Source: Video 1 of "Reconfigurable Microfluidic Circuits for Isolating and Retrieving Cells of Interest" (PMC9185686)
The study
The authors print microfluidic circuits on Petri dishes whose walls are liquid interfaces between culture medium and an immiscible fluorocarbon (FC40), and develop ways to build new walls around chosen cells so that they can be recovered.

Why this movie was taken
It follows primary mouse bone marrow-derived macrophages (about 20 µm across, from hCD68-GFP mice) attached in the central conduit of an "m"-shaped circuit. Two laminar streams, medium alone and medium plus 10 nM complement component 5a (C5a, on the right), run side by side down the conduit at 1 µL/min in total; diffusion between them makes a gradient across its width (calculated maximum width about 80 µm). Single phase-contrast view, no fluorescence shown; cells are small dark dots and the thin lines are FC40 walls. IncuCyte ZOOM, 37 °C, 3 frames per hour, imaged for 28 h; whether the file covers all of this is unsure. No clock or scale bar seen in the frames supplied.

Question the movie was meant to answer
How do the macrophages move, and how are they distributed across the conduit over time, when exposed to a C5a gradient?

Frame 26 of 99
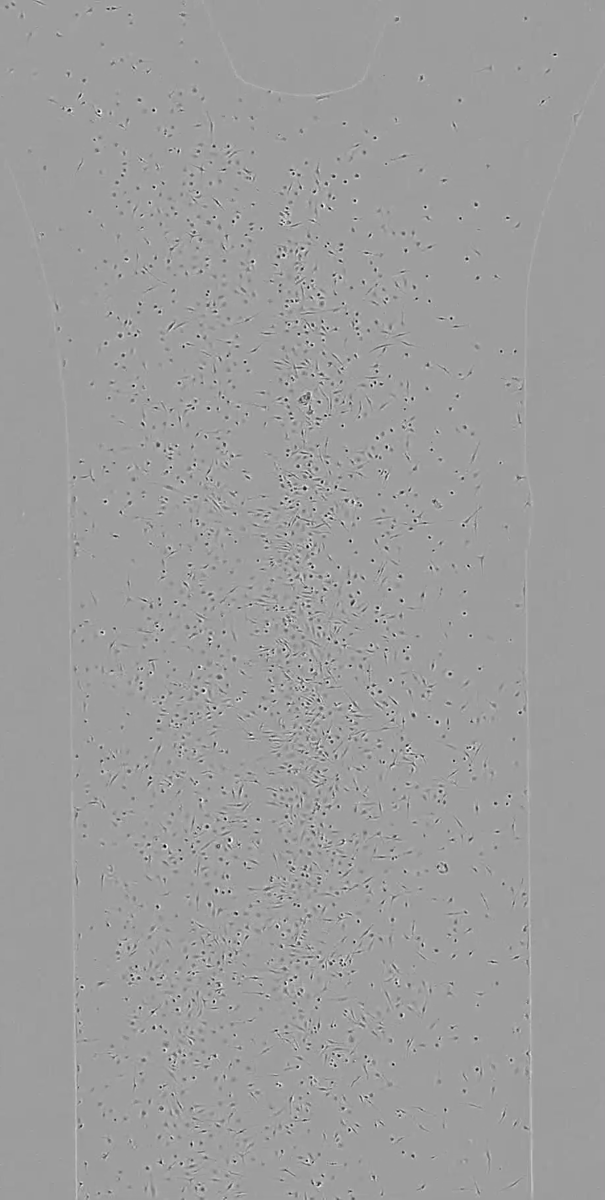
Bone marrow-derived macrophages have begun crawling up the C5a gradient between the fluid FC40 walls, where medium and medium plus C5a run side by side below the central wall. With mixing mainly by diffusion, C5a should grade from low to high only around the midline, across at most about four cell diameters. In other work, these cells sense C5a through the G protein-coupled receptor C5aR1, which gives their crawling its direction (PMC13061319); cells far out in either stream should have little cue.

At the start the macrophages lie crowded over the medium side and the centre, and sparse on the far C5a side, so that sparseness comes from seeding. The midline band does not. Over these eight hours or so a thin strip empties just on the medium side of the midline, along most of the conduit, while the band beside it fills. Cells at the band's medium-side edge move mostly toward C5a (about nine in ten of the larger steps), whereas those far out on the medium side go either way. Directed crawling by cells near the interface therefore builds the pattern. Spindles at that edge tend to lie across the flow, as expected of cells protruding along the gradient and not simply aligned by shear.

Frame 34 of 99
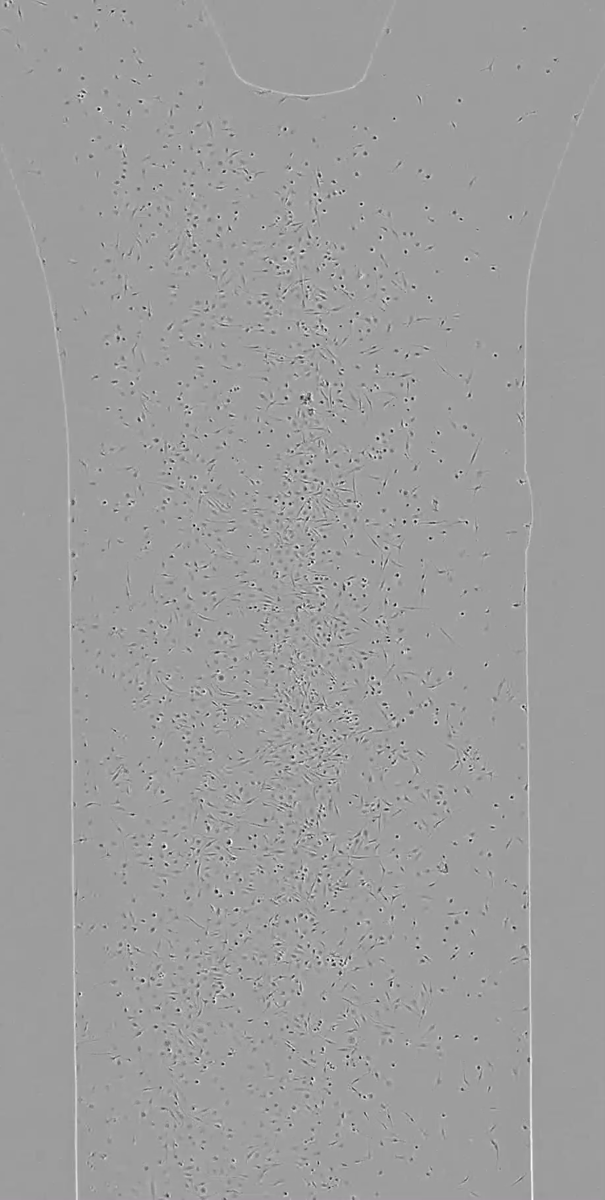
The macrophages refill the thinned strip from its medium side by crawling toward C5a. Cells in the strip and just outside it make most of their larger moves that way, roughly four in five, while cells inside the band and in the C5a stream move in either direction. As the newcomers arrive, the sharp upper edge of the band softens, and the band looks broader and less tightly packed. A small clump in the band stays put, so cells are crawling and not being carried along by flow.

Directed movement was strongest at the band's own edge before; now it reaches farther into the medium stream. A strip emptied by a fixed slope should stay empty, so C5a has probably reached cells that had no cue earlier, through a shift of the interface toward medium or wider diffusion. Nothing here reports C5a itself, so the choice stays open. The far C5a side remains sparse.

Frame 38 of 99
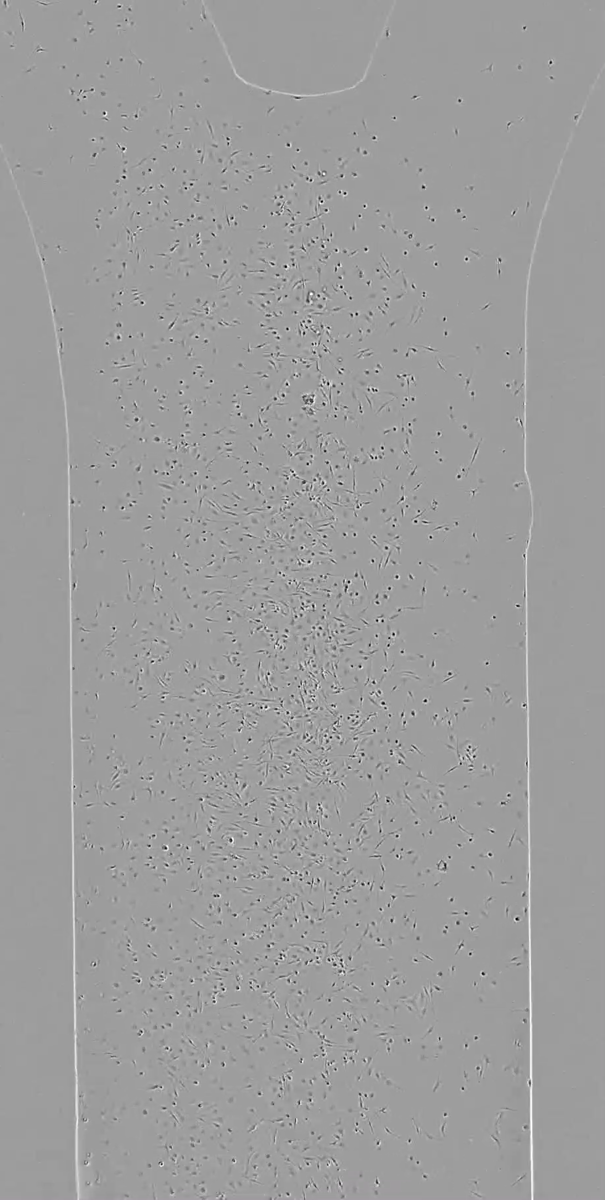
The macrophages keep crawling in from the medium side, and the crowd along the midline broadens on that shoulder through the middle of the conduit. Many shoulder cells are thin spindles lying across the stream, as expected if actin-driven protrusion carries them along the C5a axis. Followed from frame to frame, shoulder cells in the upper and mid conduit drift toward C5a, so the axis also has a leading end; lower down the drift is weak. The refilled strip is thus being fed by arrivals from the medium side.

On the C5a side, scattered cells change shape and shift locally, while small clusters stay in place and merely rearrange. Uniform C5a near receptor saturation would probably keep cells responsive but give them no direction. About 80 minutes have passed at the stated frame rate, enough for slow macrophages to move only a few cell diameters, so modest redistribution is plausible.

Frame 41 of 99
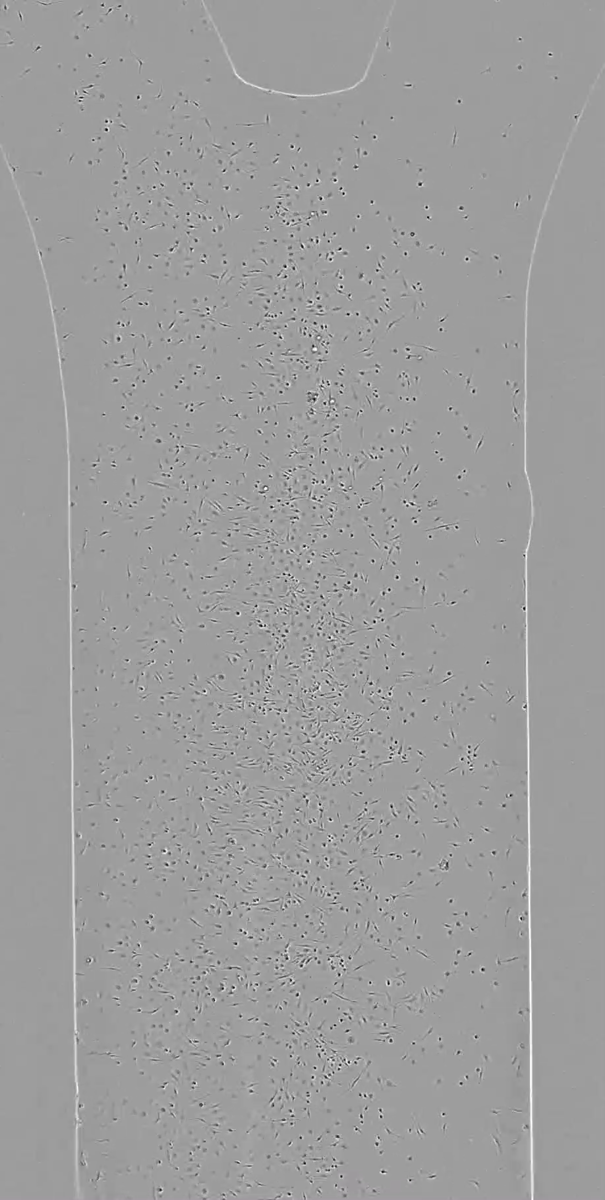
The macrophages in the medium-side shoulder keep making a small net shift toward C5a over about an hour. Cells there drift inward in the upper and mid conduit, so the medium side loses cells and the midline band gains a similar number; in the lower conduit there is little clear drift yet. The shoulder still holds many thin spindles lying across the stream. Neighbouring cells lengthen, shorten or move between frames, as expected of cells that repeatedly extend and retract protrusions.

The transverse spindles and the inward drift occupy a zone many cell diameters wide, broader than the calculated gradient of about four. The interface may be broader or less steady than calculated, or cells may persist in an earlier direction or follow signals from neighbours; these frames cannot separate those. The far C5a side remains sparse, and the margin beside the medium-side wall still holds few cells.

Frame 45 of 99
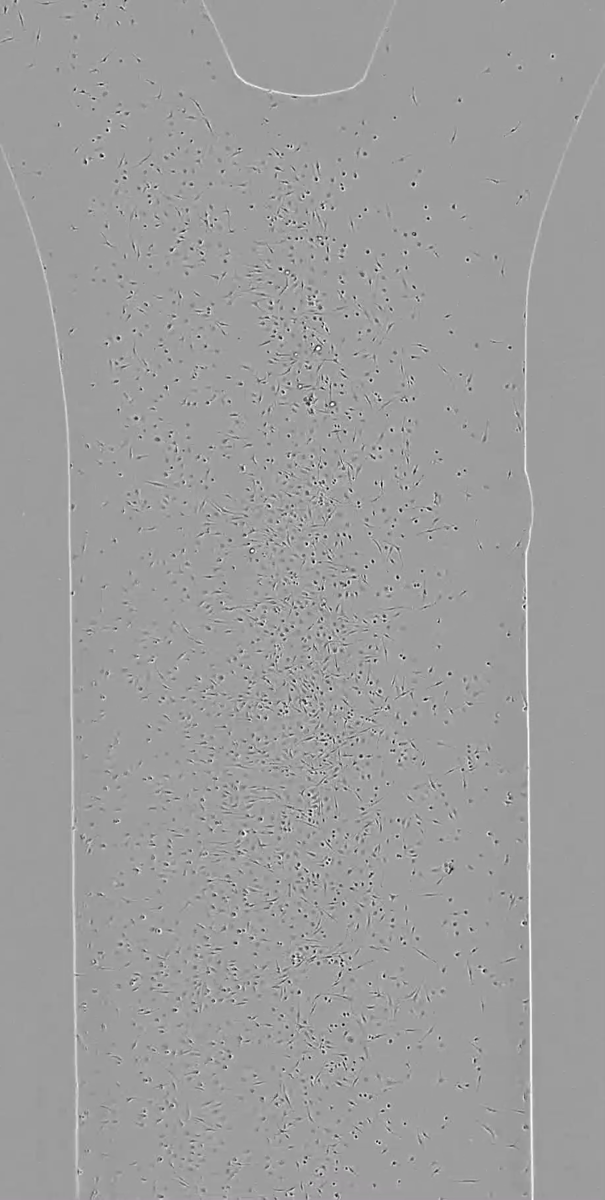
The macrophages keep draining from the medium side toward C5a over these 80 minutes, and orientation now differs across the band. In the medium-side shoulder, thin spindles stay mostly crosswise and drift inward, in the mid conduit from as far out as the middle of the medium stream. Cells nearer the midline and on its C5a side lie at mixed, often oblique angles, some stretched long, and show no shared direction of travel. One reading is that shoulder cells protrude along the C5a slope, while cells that have reached higher C5a, with more receptors occupied, lose a clear direction. Crowding and contact between neighbours could also scatter their axes.

Spindles change position from frame to frame within a lasting pattern, so the crosswise alignment is maintained by cells that keep moving. An arc of compact cells low in the band and a clump on the C5a side stay put, so motility varies between cells. The far C5a side remains sparse.

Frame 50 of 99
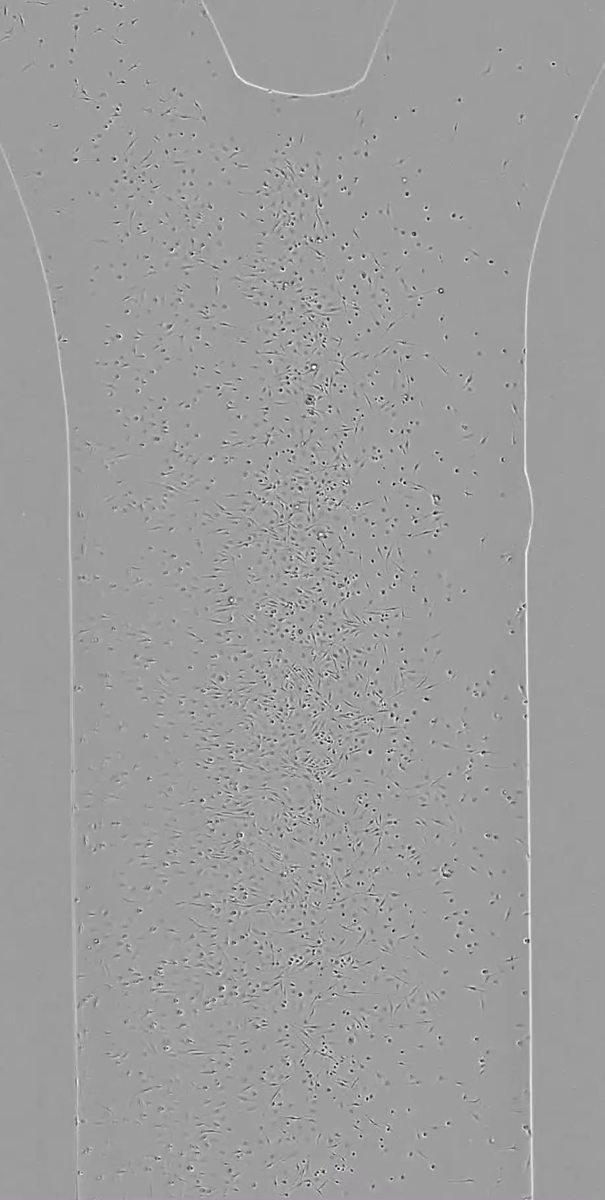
The macrophages on the medium side are now moving toward C5a in numbers over about 100 minutes. From the middle of the medium stream to the band's shoulder, most larger steps in the mid conduit point that way, and crosswise alignment spreads over the same wide zone through the mid and lower conduit. The medium side loses cells while the band gains, and the edge between them becomes somewhat clearer in the lower conduit. Upstream, the response stays confined to a narrower zone, with no inward drift far out, which would fit a C5a slope that widens downstream. Cells near the medium-side wall also turn pale, so some of the apparent thinning there may be lost contrast; the directed movement is not.

On the C5a side, contacts between cells turn over: the arc of compact cells low in the band loosens, one loose group disperses and another gathers higher up, near the bulge in the wall, while an older clump persists. Such local regrouping probably reflects cell contact or neighbour-derived signals, since C5a there should be nearly uniform. The far C5a side remains sparse.

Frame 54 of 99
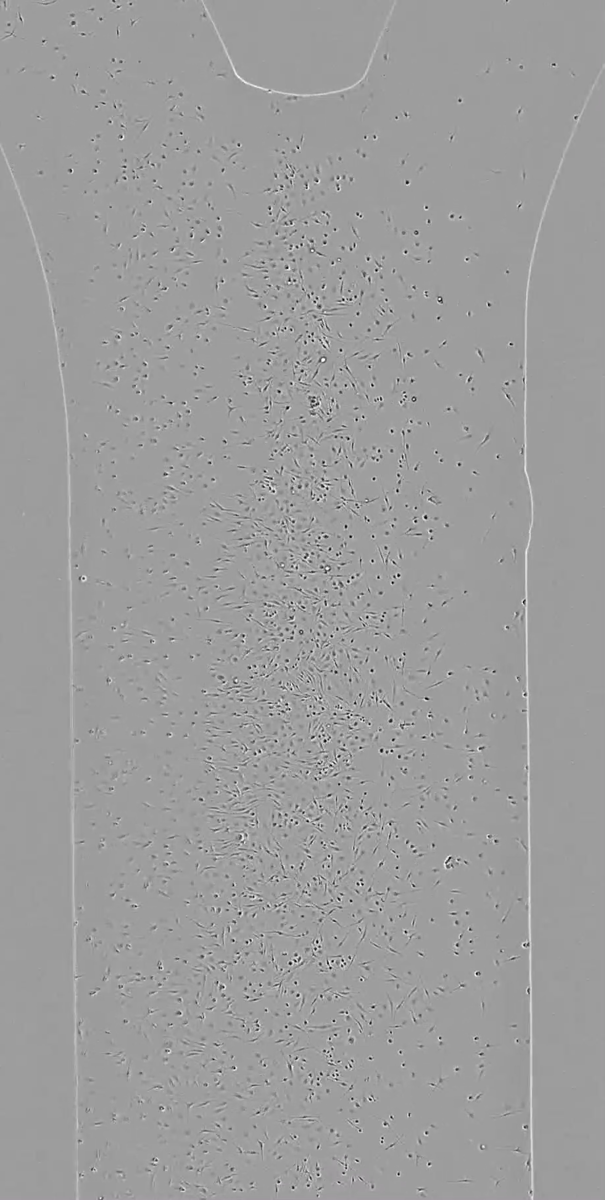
The macrophages continue to stream out of the low side of the gradient: over about 80 minutes the outer medium stream thins while the band's medium-side shoulder fills, so the edge between them sharpens, especially in the mid-conduit, where crosswise spindles border a thinly populated strip. In the mid and lower conduit even cells well beyond that edge still tend to lie crosswise and drift toward C5a, whereas upstream the outer cells show no shared direction. This is the pattern expected if the C5a slope reaches far into the medium stream downstream but only a short way near the confluence. The edge lies well to the medium side of the midline, so the interface may be off-centre. Outer cells look pale, so their number is probably underestimated.

Deeper in the band, cells lengthen into small, locally parallel groups at oblique angles, probably organised by contact with neighbours more than by C5a. The C5a side shows only local shuffling and stays sparse.

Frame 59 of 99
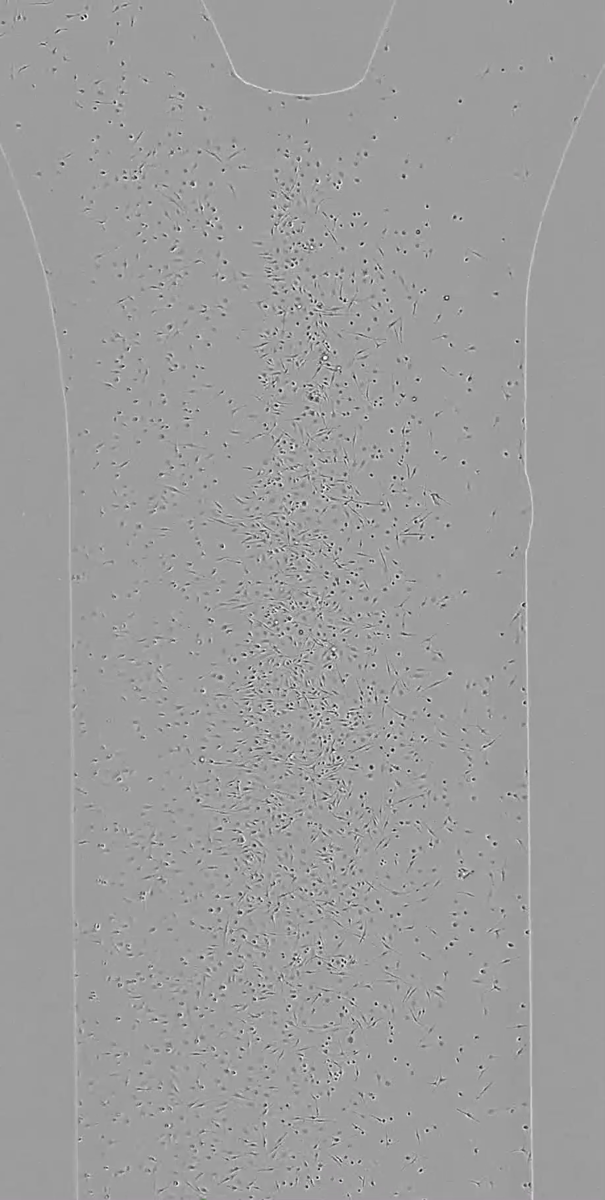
The macrophages now clear the low side of the gradient in the upper conduit, where a thinned strip again separates the band from scattered medium-side cells; over about 100 minutes the zone just outside the band loses more than half its cells while the band beside it gains. The cells there are crawling toward C5a, which explains the strip better than detachment, and the earlier refilling was therefore temporary. In the mid-conduit the edge of the band moves by no more than about a cell diameter, but crosswise spindles keep packing into it.

Farther out, the response is weakening: in the mid conduit, cells in the middle of the medium stream no longer drift inward clearly, whereas in the lower conduit they still do. A C5a slope retreating toward the midline from upstream down would give this order, though no tracer shows it. Near the bottom the edge stays blurred, perhaps because diffusion has made the slope shallower downstream.

The C5a-side margin hardly advances, and the old clump there persists.

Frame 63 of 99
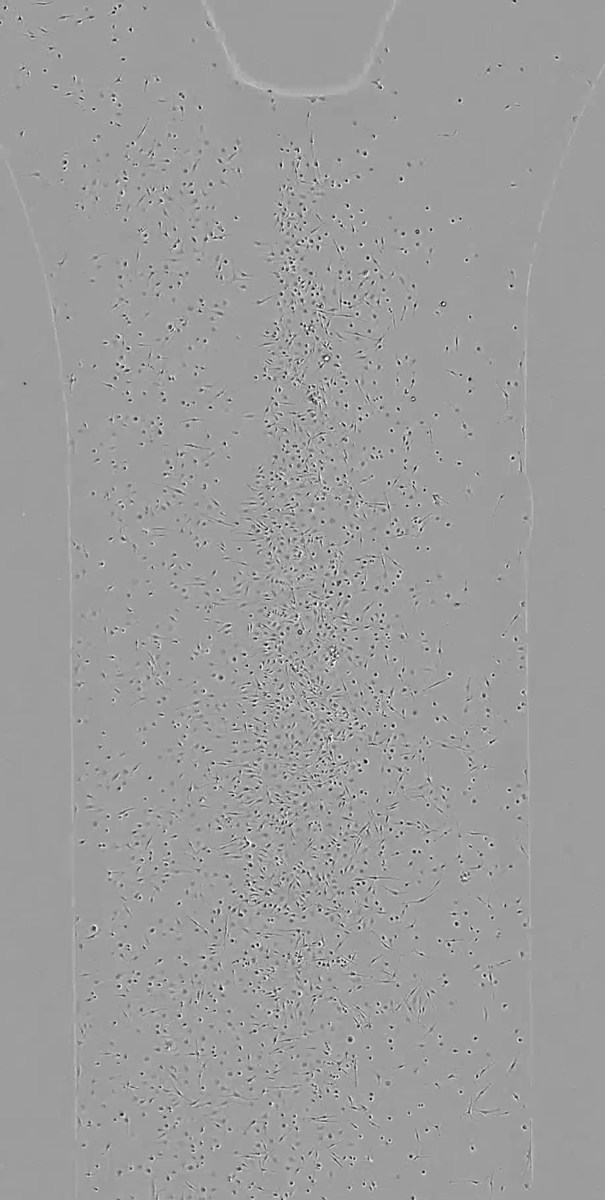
The macrophages at the rear of the band make a marked shift toward C5a, and the cleared strip reaches farther downstream. Over about 80 minutes the band's medium-side edge moves inward by roughly two to three cell diameters through the upper and mid-conduit, and by more in the lower conduit, where a diffuse shoulder becomes a firm edge fringed by crosswise spindles. Directed movement is now confined to cells next to the band; those in the middle of the medium stream lose both their inward drift and their crosswise alignment. The C5a slope has therefore probably drawn back toward the midline, leaving outer cells without a cue. The walls' contrast changes at the same time, so altered flow could be the cause, and cells look sharper too, but focus alone would not change which way they move.

On the C5a side, long cells briefly line up nearly end to end, reaching away from the band, then partly separate, while a neighbouring stretched cell and the old clump stay put. Contact between cells probably organises this local line better than nearly uniform C5a could. It does not become mass crossing.

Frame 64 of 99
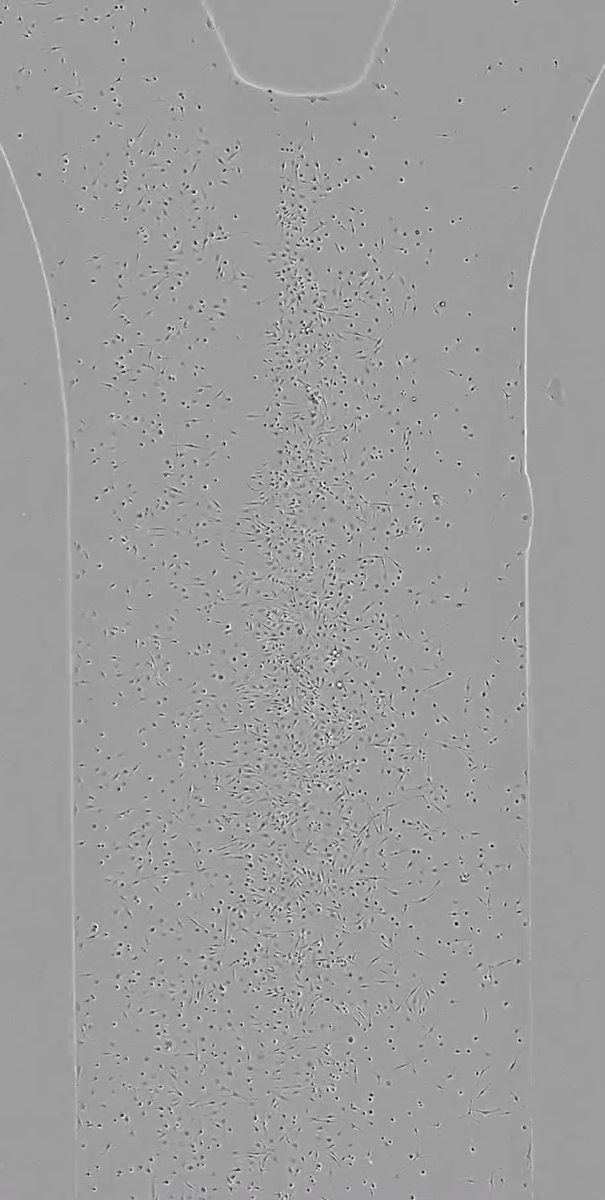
The macrophages hold their overall distribution over this single interval, about 20 minutes at the stated frame rate. Crosswise spindles still border the cleared strip, with no clear further advance of the band's medium-side edge. Within the crowded band, cells change shape and shift slightly among their neighbours, whereas on the C5a side a stretched cell, a curved row of cells and the old clump stay almost exactly in place. This fits slow crawling, in which protrusion can reshape a cell well before its body moves far, so the inward shift needs longer intervals to show.

The FC40 walls become much brighter without moving appreciably, perhaps through a change in focus or in the fluid interface's slope with pressure. Attached cells are not swept along, but a flow change could still shift the C5a gradient before they respond. One bright, rounded body disappears from the upper band, possibly a loosely attached cell or debris carried off.

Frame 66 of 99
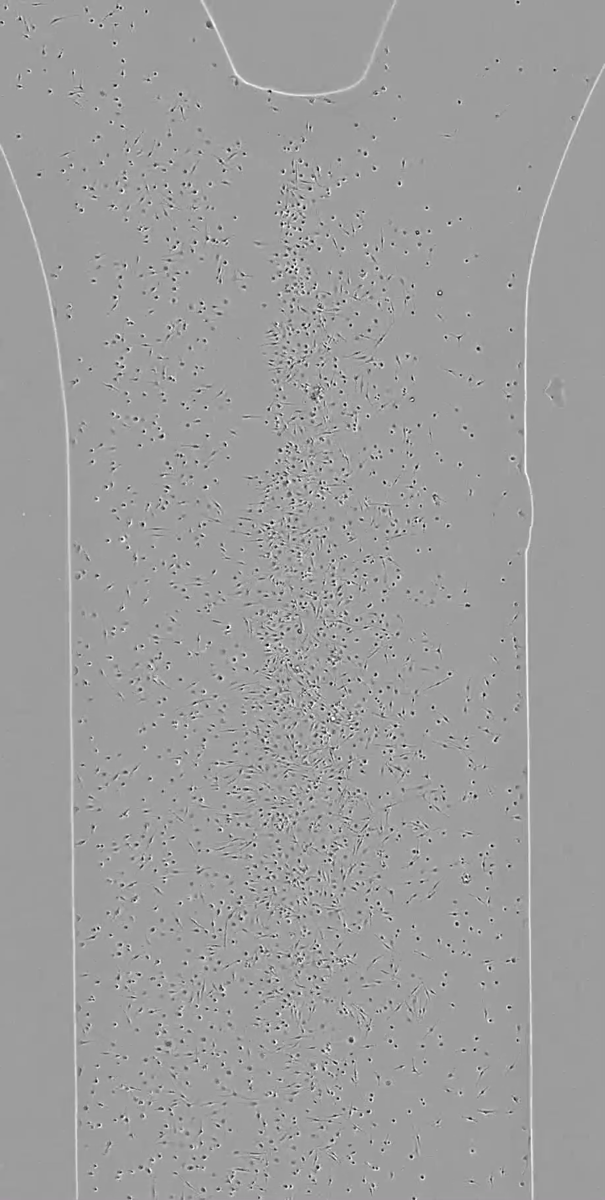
The macrophages hold their overall distribution over about 40 minutes, but cells on the C5a side of the lower band pull in. Several long, thin cells there shorten, and the chain of stretched cells reaching out from the band breaks into shorter, separate ones, mostly by the first of the two intervals. This fits the rear or a long protrusion letting go and contracting, a step of crawling that can be quicker than moving the cell body. Without a lasting C5a slope there, nothing would favour keeping one long front, though that is a guess. A fan of elongated cells farther downstream and the old clump persist, so it is not a general rounding-up.

Crosswise spindles still border the cleared strip on the medium side, with no clear further advance. The FC40 wall brightens downstream without moving, and the band keeps its place, so any flow change has not visibly displaced it.

